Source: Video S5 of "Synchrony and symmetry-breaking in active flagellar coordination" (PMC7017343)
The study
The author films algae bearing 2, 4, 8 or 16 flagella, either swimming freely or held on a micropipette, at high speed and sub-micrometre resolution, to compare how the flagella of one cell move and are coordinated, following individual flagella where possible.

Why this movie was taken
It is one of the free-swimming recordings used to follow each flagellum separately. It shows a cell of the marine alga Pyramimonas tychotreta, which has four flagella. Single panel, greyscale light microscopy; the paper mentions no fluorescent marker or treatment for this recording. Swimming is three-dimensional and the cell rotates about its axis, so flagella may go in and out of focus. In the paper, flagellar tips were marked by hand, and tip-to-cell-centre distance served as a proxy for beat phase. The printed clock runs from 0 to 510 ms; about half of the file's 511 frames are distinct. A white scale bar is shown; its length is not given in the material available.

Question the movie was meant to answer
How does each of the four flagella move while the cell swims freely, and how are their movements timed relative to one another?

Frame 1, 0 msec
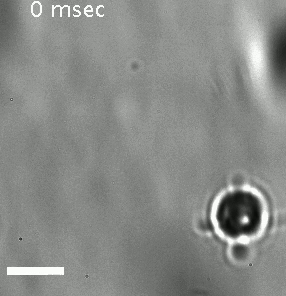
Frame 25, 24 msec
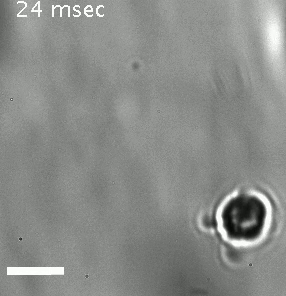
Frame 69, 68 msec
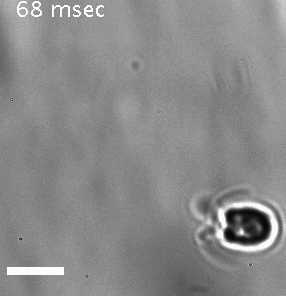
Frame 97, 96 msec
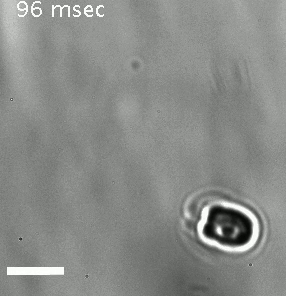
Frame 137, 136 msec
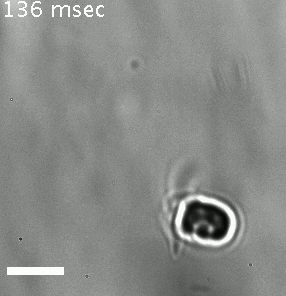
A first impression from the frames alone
One member of the beating pair stops for about four beats and restarts while its opposite continues. Seen in frames: this flagellum extends at about 4 and 12 to 18 ms, then remains a rounded loop until about 67 to 70 ms, while the opposite shaft continues every 10 ms. The cell turns from end-on to side-on during the pause and starts translating when the flagellum resumes. Inference: there are two kinds of hold in one cell, a brief single-flagellum pause and a hold lasting the whole recording in the other pair. The brief pause acts like a steering switch and is hard to explain by a uniform signal reaching all flagella.

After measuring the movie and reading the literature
One flagellum pauses while the cell turns
In one swimming four-flagellate alga that was using only two opposite flagella, one of the two stopped making visible strokes for about four beats while its partner continued, and the cell tipped over during those beats (one event in one cell).

This concerns one pause in one cell. Three tests that a causal claim needs could not be run: a second focal plane, repeated pauses, and manipulation of calcium or stimulus. A fourth, a loop detector, was run and failed its own control once the cell was side-on.

The alga has four flagella but swims with one opposite pair; the others lie folded back. At first the cell is nearly end-on, with idle flagella as bumps above and below and beating ones left and right. The left flagellum makes two strokes, folds by frame 21-22 and remains a loop until about frame 69, then sweeps again at 70-71. Its partner strokes on about every 10.7 frames. In an angular kymograph the left flagellum's interrupted band becomes continuous over frames 22-70 and is interrupted every beat afterwards. About four strokes are missing. The loop wobbles at beat rate; passive rocking is the simplest reading, but weak beating in the folded posture is not excluded.

Tilt, inferred from aspect ratio, is about 20 degrees while both beat, rises to 57 while only one beats, and levels off near 65 within about ten frames of the restart. Off-balance propulsion predicts this. The end is blurred because aspect ratio saturates near side-on. Drift in the image rises about 2.5-fold at the restart; correcting for tilt leaves about 1.7-fold, so the 'starts translating' claim is partly geometry, and the cell was already moving before the pause.

The source paper partly contains the event. Figure 3b shows f1 without bright beats from about 0.03 to 0.14 s while f3 beats until about 0.11 s. Two features of that plot cut against a clean reading: faint f1 bands inside the pause, and a dim f3 at 0.12-0.18 s. The text says full beat cycles are sustained in both. It describes partial activation, reactivation and large-angle turns in general; the supplement shows P. tychotreta with one, two or three flagella active; P. parkeae flagella stop one after another. Phytophthora zoospores also turn by halting one flagellum. None of five other opened movies showed the same pause, but they were sampled sparsely and none is this species.

Aligning beats to Figure 3b gives about 2.1 ms per frame, so the printed clock appears twofold too fast and the pause lasts about 100 ms.

Seen: one flagellum without visible full strokes, its partner beating, the cell tilting meanwhile. Inferred: that the imbalance turned the cell. Untested: a steering switch, local calcium, or a cell-wide signal with unequal thresholds. The near in-phase restart may be new but rests on two earlier beats. I rate this a new instance of a known behaviour.

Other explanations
1. Full strokes hidden out of the focal plane: about 0.1. Against: strokes before and after interrupt the kymograph band, which is continuous in the pause. The contrast filter does not settle it.
2. Weak or partial beating in the folded posture rather than arrest: about 0.25. For: beat-period oscillation of the loop, faint f1 bands. Against: body and idle flagella rock in step; the paper ascribes small fluctuations of idle flagella to passive movement.
3. Flow, surface contact or the out-of-focus object at upper right turns the cell or triggers the pause: about 0.3. For: chamber about 50 um deep, the object leaves as the turn proceeds, touch-sensitive gaits in the paper. Against: tilt begins when one-sided beating begins. Not testable here.
4. Phase slip: below 0.1; about four missed strokes are too many, though a slip or drift may explain the change of relative phase.
5. A cell-wide signal with unequal flagellar thresholds: not excluded; the first reader's argument against a uniform signal is too strong.

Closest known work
Nearest: PMC7017343 (opened, source paper): same cell, plotted in Figure 3b; partial activation and turning stated in general. Left as new: the explicit within-pair pause, its beat count and its timing against the tilt, in one event.
PMC9068220 (opened, passages; Phytophthora zoospores): posterior flagellum temporarily halts while the anterior one rotates the body; same logic, but two unlike flagella.
PMC3973360 (opened, passages; Chlamydomonas): transient slips, trans flagellum faster with smaller envelope; not a several-beat arrest.
PMC7616082 (opened, passages; P. octopus): whole-cell stops, all eight leave the stop together.
PMC7616080 and PMC11098555 (abstracts only): antiphase switching in ptx1; steering by differential amplitude.

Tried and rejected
Maximum-radius 'reach' of the left flagellum: saturated by background, gave nothing. Loop-contrast filter as proof of arrest: failed its control after restart, so not used as decisive. Lower-sector peaks before frame 70 mix held and beating flagella; not used. Raw-mask aspect ratio disturbed by the notch over frames 43-61, replaced by convex hull. Duplicate frames rejected. 'Starts translating on resumption' narrowed: partly projection, a smaller rise remains. The last available calls were used, so no further test could be added.

